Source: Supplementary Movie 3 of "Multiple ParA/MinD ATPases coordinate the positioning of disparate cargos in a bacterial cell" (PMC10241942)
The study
The authors work with Halothiobacillus neapolitanus, a slow-growing, sulfur-oxidizing, rod-shaped bacterium (doubling time about 6 h) that encodes seven putative ParA/MinD-family ATPases. They delete these genes one at a time and image fluorescently labelled cell components.

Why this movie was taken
Hn0912 encodes one of these ATPases and lies near genes for carboxysomes, the protein-shelled compartments that enclose the carbon-fixing enzyme Rubisco. The movie compares living cells with and without this gene. Top panel (A): wild type. Bottom panel (B): ΔHn0912, the gene deleted. Green: carboxysomes, labelled through the Rubisco small subunit CbbS fused to mTurquoise2. Blue: phase contrast, showing the cell perimeter; cells look dark on a blue background. Cells grow on an agarose pad of growth medium with controlled temperature and CO2. The printed clock (hr:min) runs from 00:00 to 09:00 in both panels; playback is about 2,400 times real time. Each panel has a scale bar, but its length is not stated for this movie.

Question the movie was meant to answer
Where are carboxysomes in cells with and without Hn0912, and how do they behave as the cells grow and divide?

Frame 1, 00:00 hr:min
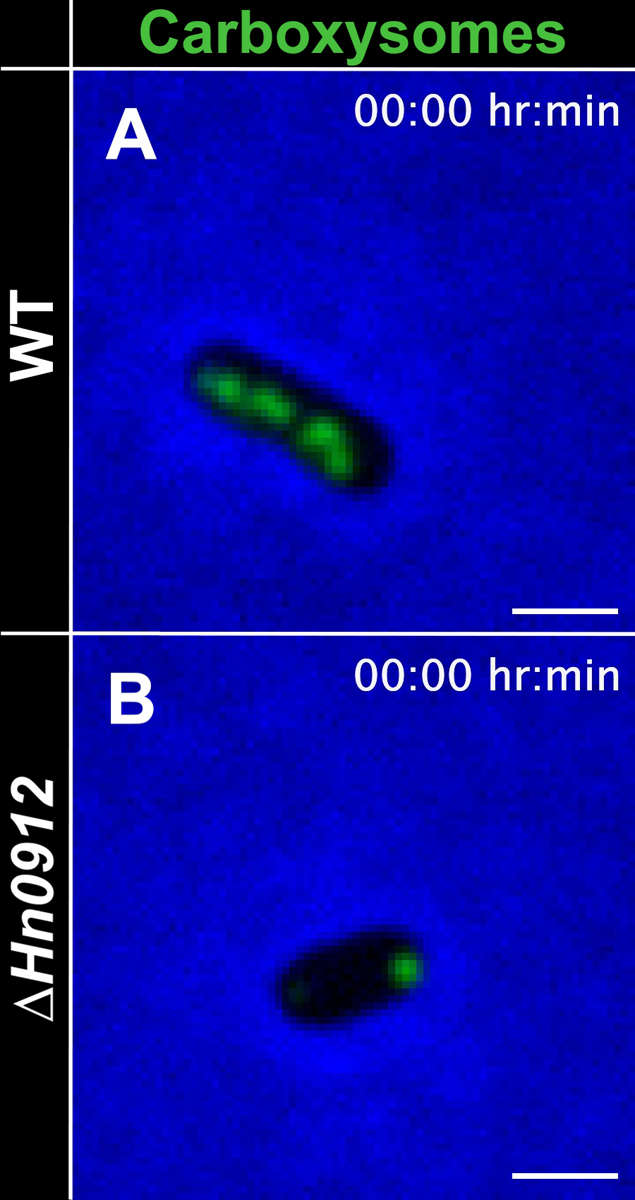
Halothiobacillus neapolitanus fixes CO2 inside carboxysomes, protein shells that trap CO2 around Rubisco. The CbbS–mTurquoise2 signal therefore shows where the cell keeps its Rubisco. Carboxysomes in this species are known to be about 40–200 nm across (PMC8262871), mostly below the resolution of light microscopy, so one focus may hold several. McdA, a ParA-type ATPase, and its partner McdB, which binds carboxysomes, are known to position them in this species and in the cyanobacterium Synechococcus elongatus (PMC8262871); ATPase gradients on the nucleoid spread the cargo, so both daughters inherit some. Hn0912's position near carboxysome genes makes it the likely McdA, and the movie tests what its loss does to placement and inheritance.

The wild-type cell now holds carboxysomes along much of its length, in several partly merged foci with a gap near mid-cell, so both halves are already stocked. A slight narrowing there suggests that division may be approaching. The ΔHn0912 cell has almost all its signal in one compact focus at one pole, a barely detectable trace at the other, and nothing visible between. It still makes and concentrates labelled Rubisco; what differs is distribution. Probably its carboxysomes have clumped and been pushed off the nucleoid, as happens in this species when McdB is lost (PMC12204374), though DNA is not labelled here. This cell is also shorter, perhaps just earlier in its cycle.

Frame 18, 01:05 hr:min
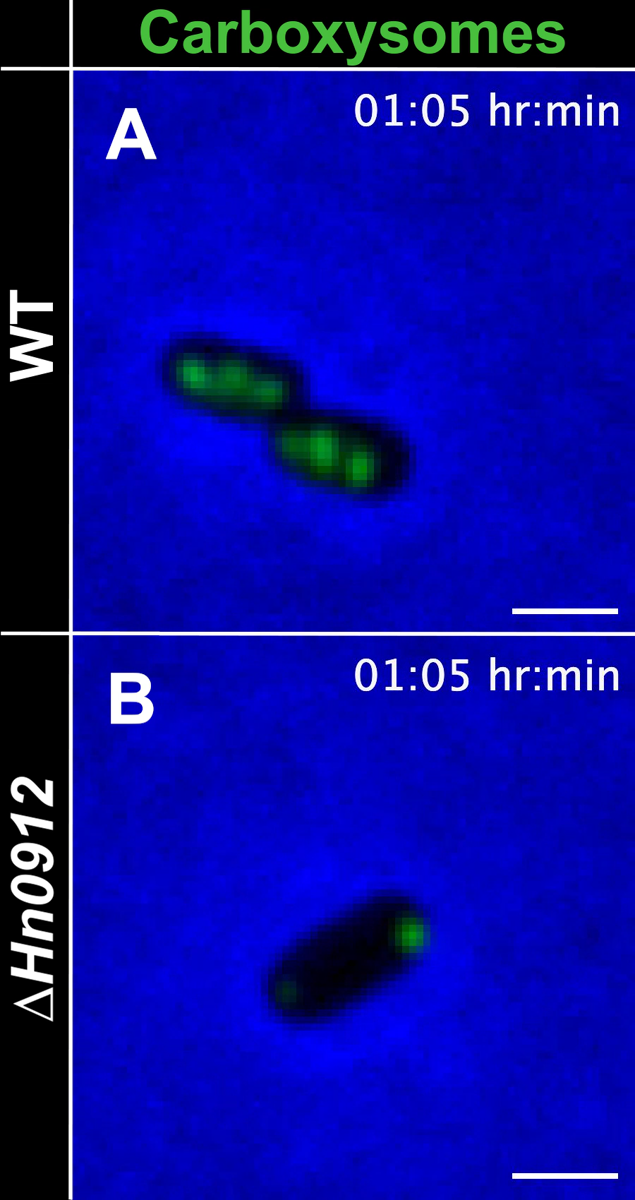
The wild-type cell is completing division, and both daughters inherit carboxysomes. The mid-cell constriction suspected earlier deepens over the first 40 minutes, and by about 01:05 the daughters have slipped out of line, so the septum has probably closed, although phase contrast cannot show whether their cytoplasms are fully separate. Each daughter carries similar-looking signal in about three partly merged foci. Carboxysomes were already in both halves, so no late transfer across the division site was needed. Within each half the foci rearrange from one time point to the next, suggesting mobile carboxysomes, as expected if an ATPase keeps repositioning them on the nucleoid; shifts in focal depth could explain some of the brightness changes.

The ΔHn0912 cell lengthens noticeably without constricting, so it is growing. Its bright focus nevertheless stays at the same pole, and the faint one persists at the other. New cell length has gained no visible carboxysomes, which argues that growth alone does not spread them.

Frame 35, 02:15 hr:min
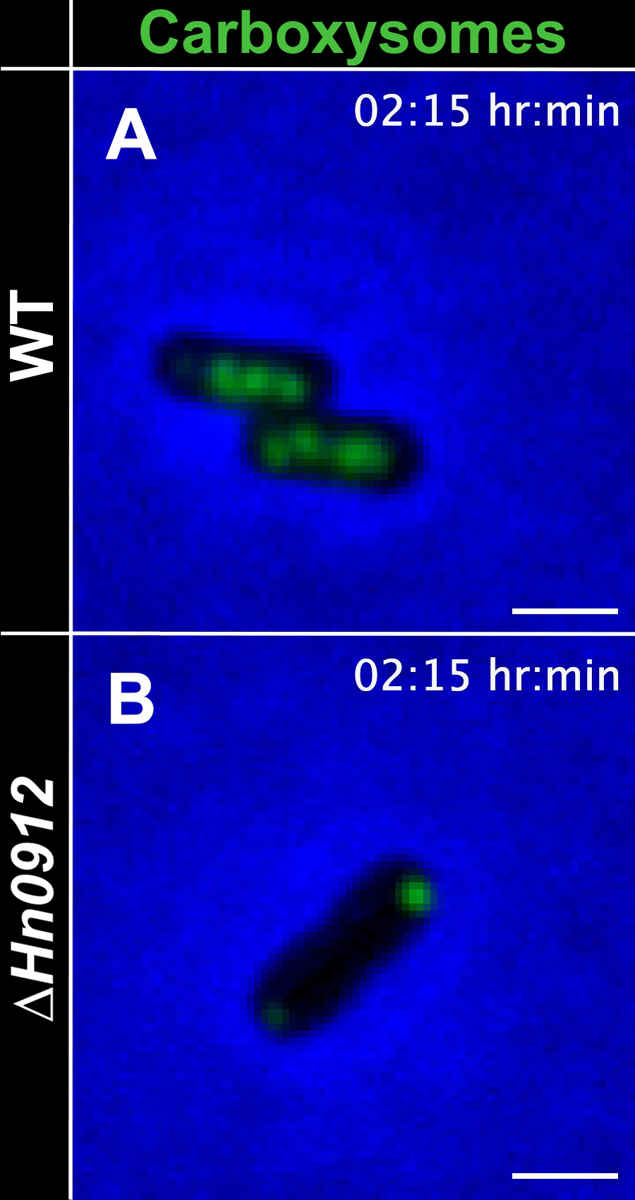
The wild-type daughters now act as separate cells, growing past each other until their new ends overlap, and both keep their carboxysomes mobile. In one daughter the brightest CbbS signal lies toward the old pole at 01:20 and toward the new pole by 01:30. By 02:15 its foci span the middle and new-pole half, leaving the old pole almost empty. Its sister also reshuffles its foci, yet its old-pole tip stays nearly free of signal. Carboxysomes thus wander within the cell body without settling at a pole, as expected if a ParA-type ATPase holds them over the nucleoid while repeatedly releasing and recapturing them. Overlapping foci and focal drift prevent tracking of individual carboxysomes.

The ΔHn0912 cell lengthens by roughly a quarter, so poor growth cannot explain its immobile cargo. Its bright focus moves outward with the advancing pole, the faint one stays opposite, and the cell body remains empty. Nucleoid exclusion probably confines the clump there, though tethering to the pole would look similar.

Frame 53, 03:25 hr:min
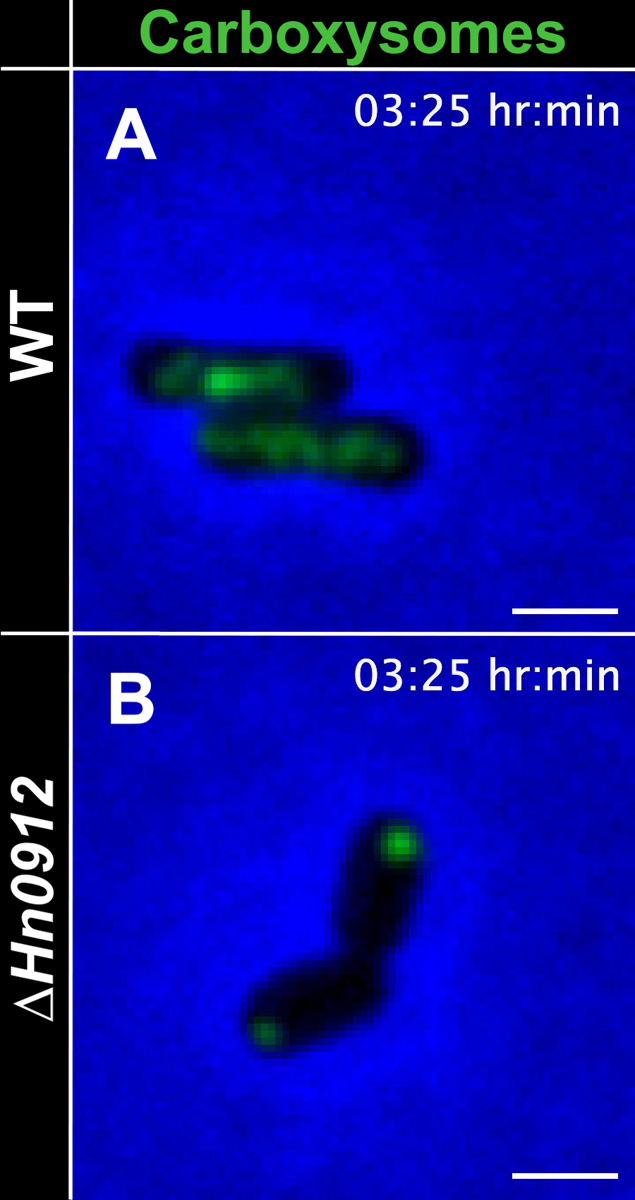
The ΔHn0912 cell divides, and each daughter inherits only what lay at its old pole. Its waist is visible by 02:25 and deep by 02:50; by 03:15 the halves bend sharply at the division site, so the septum is probably closed or nearly so. Hn0912 is thus not needed for this division, but one daughter receives most of the visible carboxysomes and the other only the fainter focus. Both new poles start empty, because no carboxysomes were near the septum. The fainter focus roughly doubles in signal between 02:15 and 03:25, while the bright one gains only about an eighth. Newly packaged Rubisco probably joins the small cluster where it already sits, though a change in focus may add to the step near 03:10. Nucleoid exclusion and polar tethering both remain possible.

The wild-type daughters elongate while keeping carboxysomes spread along their bodies. The daughter whose old-pole half was nearly empty repopulates it by 02:25, so that depletion was transient. Its sister begins to narrow at mid-length by 03:25 with carboxysomes in both halves. This continual redistribution fits ParA-type positioning and keeps both future halves supplied before division.

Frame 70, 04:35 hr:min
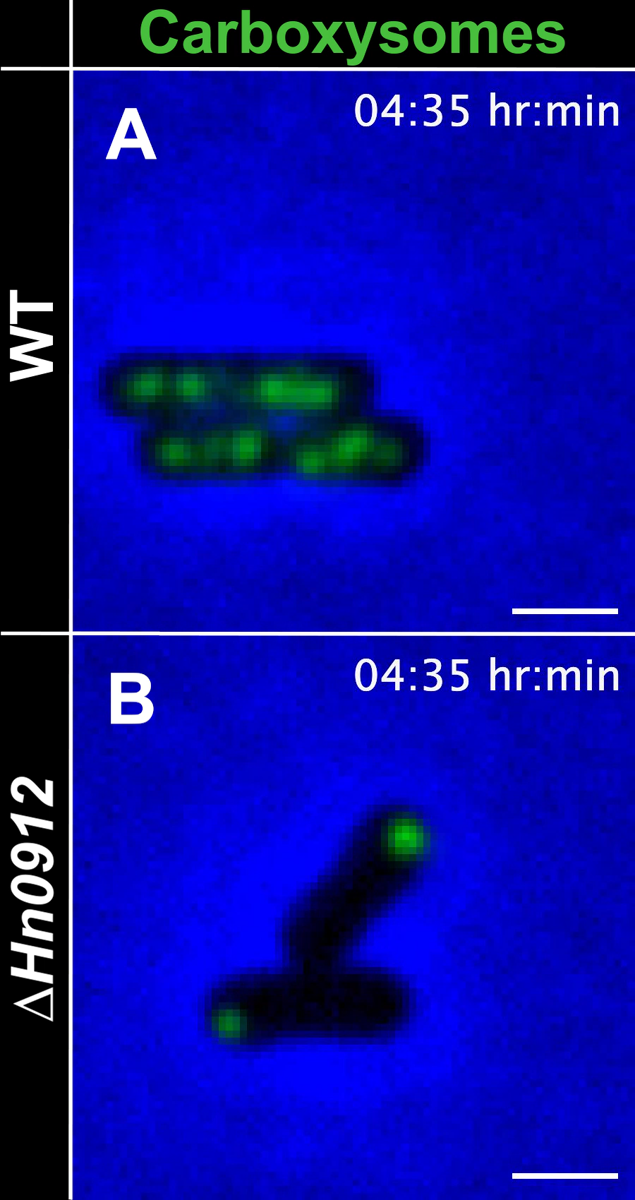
The ΔHn0912 daughters are now clearly separate: by 03:40 one cell's new pole has slipped onto its sister's flank, and it slides further along as both elongate. Each CbbS focus stays at its old pole, and no focus appears at the new poles or along the bodies. The fainter focus nevertheless gains nearly half again in signal while the bright one gains little, narrowing the difference from about 2.5-fold to 2-fold. The carboxysome-poor daughter is therefore probably adding new Rubisco to its polar cluster, which could gradually reduce unequal inheritance without correcting placement. It lengthens about as much as its sister; its own carboxysomes may suffice, or the supplied CO2 may lessen the need for them.

One wild-type cell is dividing. Its waist deepens, and from about 03:50 a lasting carboxysome-free gap and a phase-bright cleft cross its middle with both halves stocked, so its septum is probably closing, although the halves stay in line. In its neighbour, two groups separate at 04:15, refill into a row by 04:20 and separate again at 04:35, so this gap is not yet a settled division. Segregating nucleoids may carry bound carboxysomes apart, although DNA is unlabelled. Foci still reshuffle within each half, so separation into halves does not mean they have stopped moving.

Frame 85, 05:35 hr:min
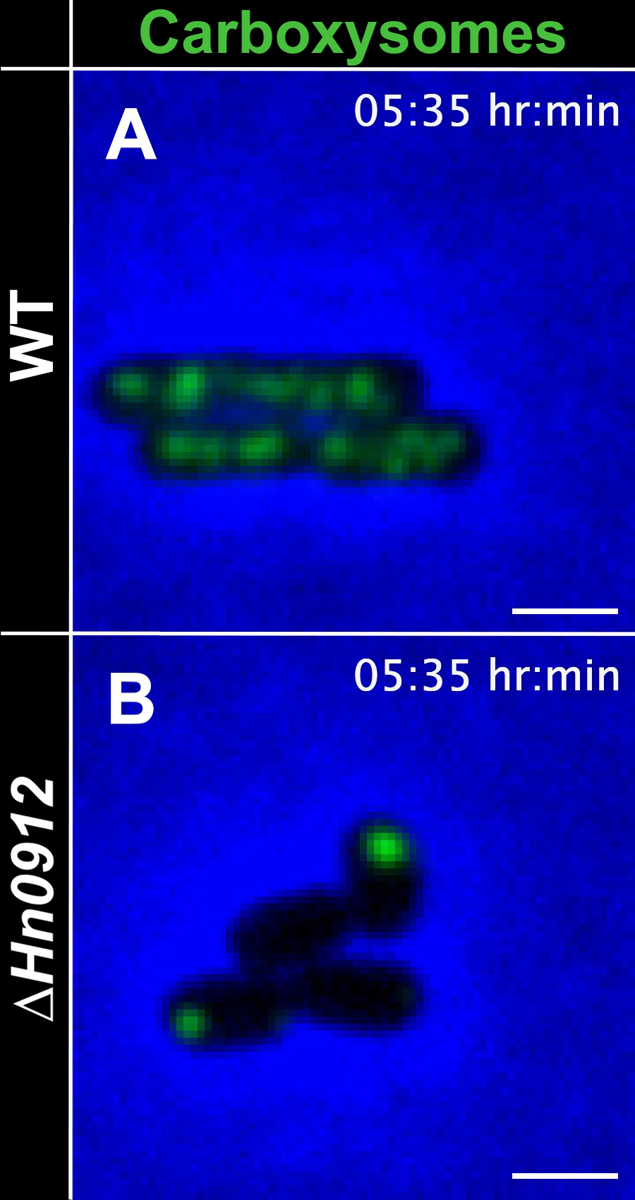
Both ΔHn0912 cells divide again, and their old-pole carboxysomes leave half the progeny with no obvious focus. Waists deepen from about 04:55, and by 05:35 both pairs bend at or slip past the division site, so the septa are probably closed or nearly so. In each pair, the cell keeping the old pole retains the compact CbbS focus; its sister is nearly dark. Weak signal appears from about 05:15 at one pole formed by this division, then at the tip of one nearly dark cell, and both are still there at 05:35, so small carboxysome groups may be collecting at these poles. The two mothers divided almost together about two hours after separating, so the unequal inheritance has not visibly delayed the carboxysome-poor one.

The wild-type cells lengthen by about a fifth. One keeps its mid-cell cleft and carboxysome-free gap throughout, so it has probably become two stocked daughters still lying end to end. The other's foci spread back into a nearly continuous row by 05:15. Its two groups at 04:35 were therefore a passing arrangement, and its carboxysomes remain mobile along the whole cell.

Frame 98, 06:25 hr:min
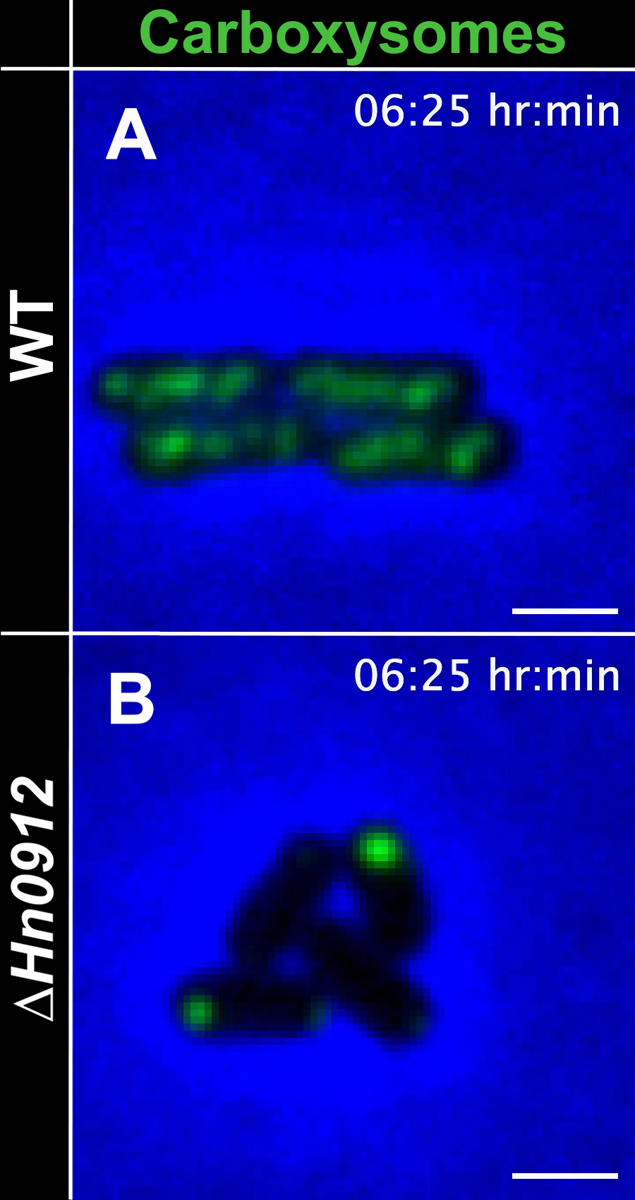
The second wild-type cell now divides, so the lineage probably comprises four cells, all with carboxysomes. The cell whose row was continuous at 05:15 develops a carboxysome-free gap and a sharp cleft at mid-length at about 05:45–05:50, and both persist, unlike the gap at 04:35. Its neighbour's two halves tilt out of line from about 06:00, as expected if their septum closed earlier. The two cells therefore divided well over an hour apart. Foci still reshuffle within each daughter, and one bright focus near a pole at 06:00 soon disperses, so carboxysomes remain mobile through division.

The ΔHn0912 siblings pivot apart and are clearly four cells, with both main foci fixed at old poles. The weak signal at one new pole persists for 50 minutes and more than doubles, so it is probably a real small focus: new carboxysomes, or a few released from the clump. A fainter one marks the tip of a nearly dark cell, with a hint of another at one tip of the second. New signal at poles rather than mid-body fits nucleoid exclusion better than tethering to old poles alone.

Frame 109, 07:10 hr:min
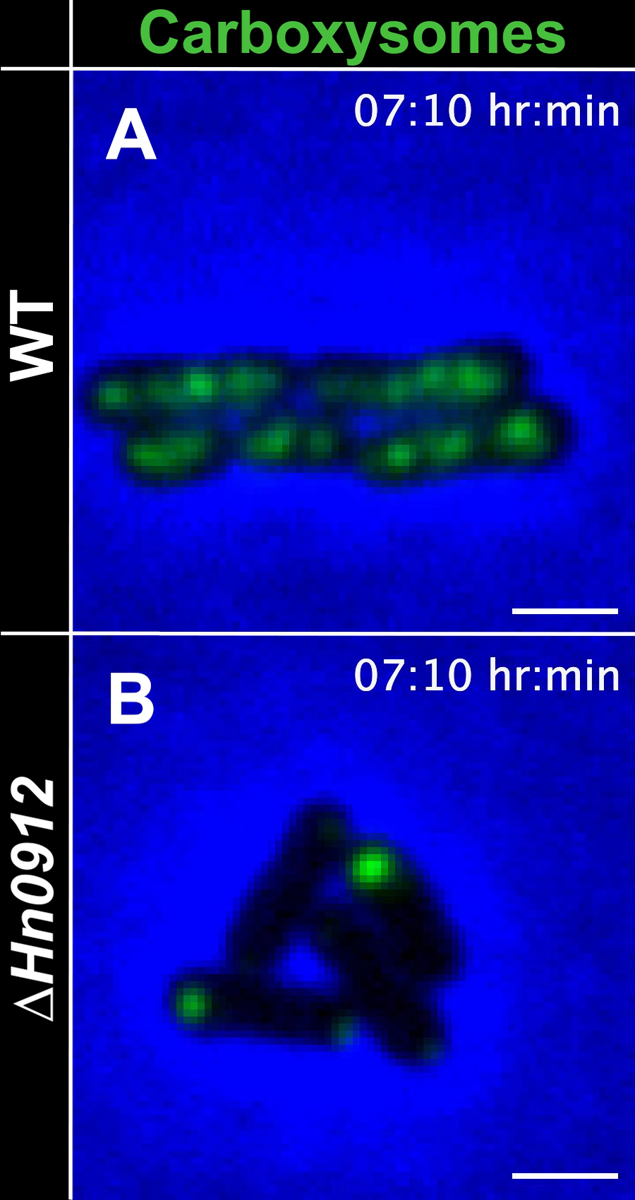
The four wild-type cells elongate and begin another round of division, still carrying carboxysomes along their bodies. One daughter narrows at mid-length, its foci separate into two groups by 06:55, and its halves tilt apart by 07:10, so this septum is probably closed or nearly so with both halves stocked. Another cell bends at mid-length while its carboxysomes still form a continuous row. Division does not freeze the cargo. In one daughter, strong CbbS signal near the old pole at 06:35 weakens by 06:40, while the opposite half brightens; a bright old-pole focus is back at 07:10. This is consistent with repeated release and recapture over each daughter's own nucleoid, though focal drift may add to the flicker.

The ΔHn0912 cells all elongate, including the two nearly dark ones, so lacking a bright cluster has not stopped growth. Small or undetected carboxysomes, inherited Rubisco or supplied CO2 could explain that. The two main foci stay at old poles, while the small new-pole focus gains about half again in signal and the faint tips of the nearly dark cells also strengthen. Cell bodies remain empty, so any new carboxysomes are being added at poles and not spread along the cell.

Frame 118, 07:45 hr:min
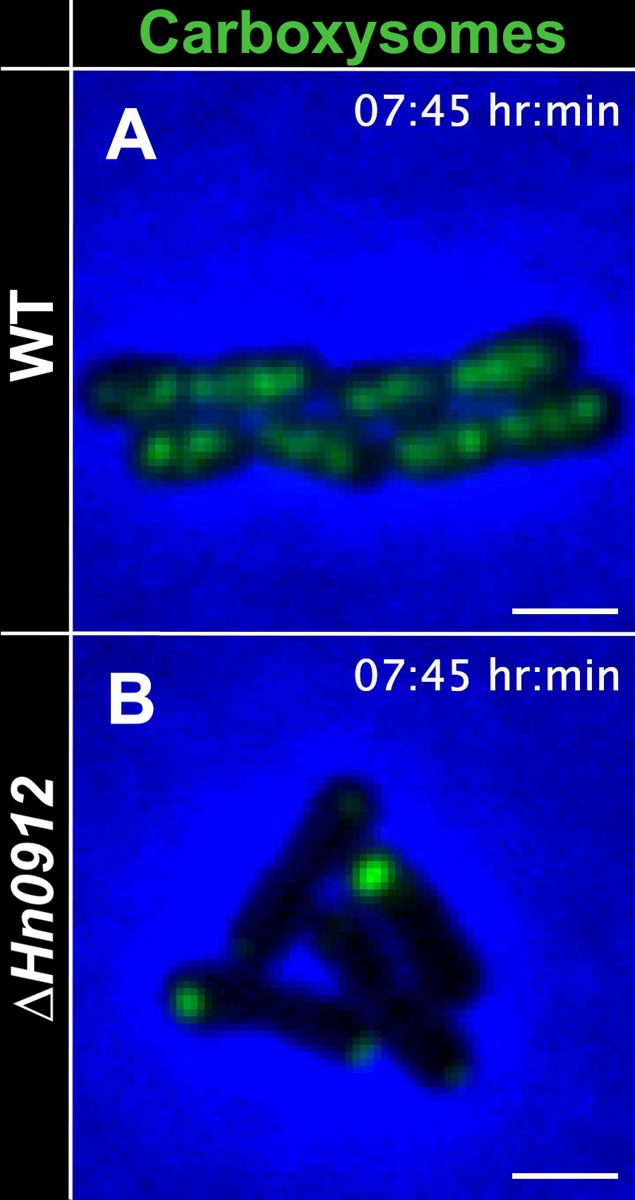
The wild-type lineage lengthens by roughly a tenth as its third round of division proceeds, and its carboxysomes keep being redistributed. In one cell, the bright focus near an outer pole at 07:10 spreads into an almost continuous row by 07:20, gathers in a bright spot further inward at 07:40, then separates into several foci five minutes later. Such reversals fit transient capture on the nucleoid better than one-way transport, though focal changes may contribute. The daughter that was splitting at 07:10 is now two bodies with a clear cleft between them. Two other cells are bent or narrowed at mid-length with carboxysomes beginning to separate into halves, and the fourth narrows while its row remains nearly continuous, so about eight bodies are taking shape, some still joined.

The ΔHn0912 cells also elongate, with both main foci still polar and the cell bodies essentially empty. The small new-pole focus keeps brightening, and each nearly dark cell now shows faint signal at both tips, stronger at one than the other. These cells may be assembling new carboxysomes, or enlarging tiny inherited ones. Either way, visible cargo still collects at poles, as nucleoid exclusion would predict.

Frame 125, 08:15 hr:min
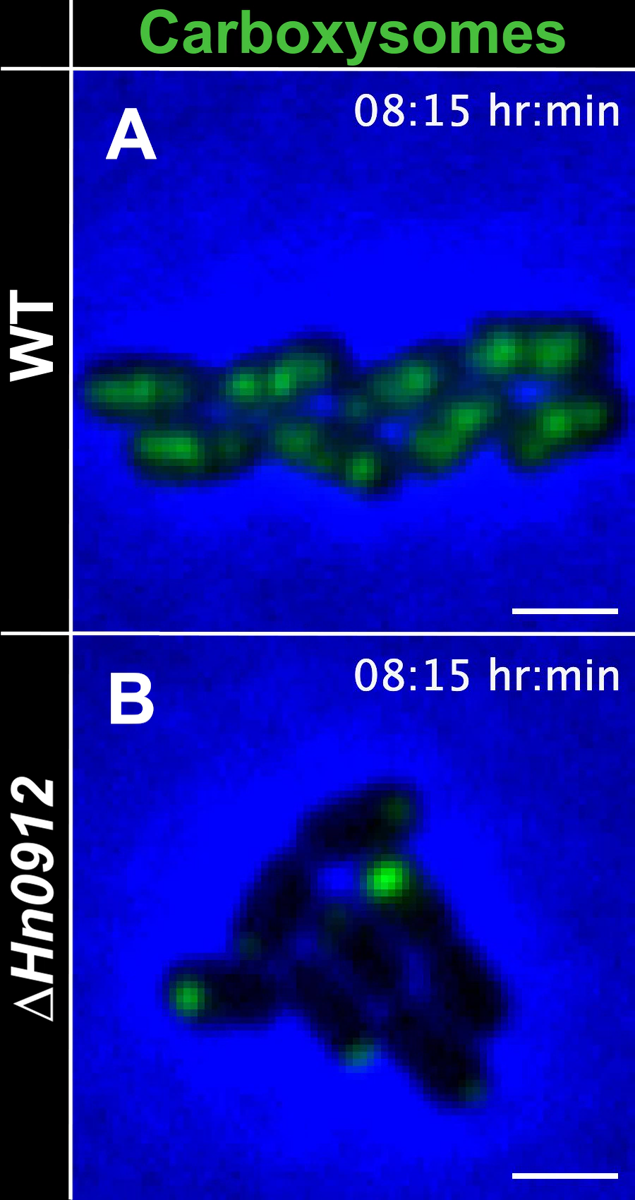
The ΔHn0912 cells enter their third round of division, and pole-bound carboxysomes again decide what each daughter inherits. The cell with faint tips kinks at its middle by 08:00 and its halves sit at a clear angle by 08:15. The cell carrying the dimmer main focus also bends apart at mid-length, and the other two narrow. Because the nearly dark cells carry faint CbbS signal at both tips, each half can receive a trace. The small new-pole focus likewise stocks a daughter that would otherwise be empty. The brightest focus lies at just one pole, so its cell's other half still has no visible cargo. Polar accumulation at both ends can thus soften the inequality without correcting it.

The wild-type cells complete much the same step: by about 07:55 carboxysome-free gaps separate the halves of every pair, and the halves then tilt and slip past one another, giving about eight bodies, some perhaps still joined. All carry substantial carboxysome signal, and their foci keep merging and separating, as expected if positioning continues through division.

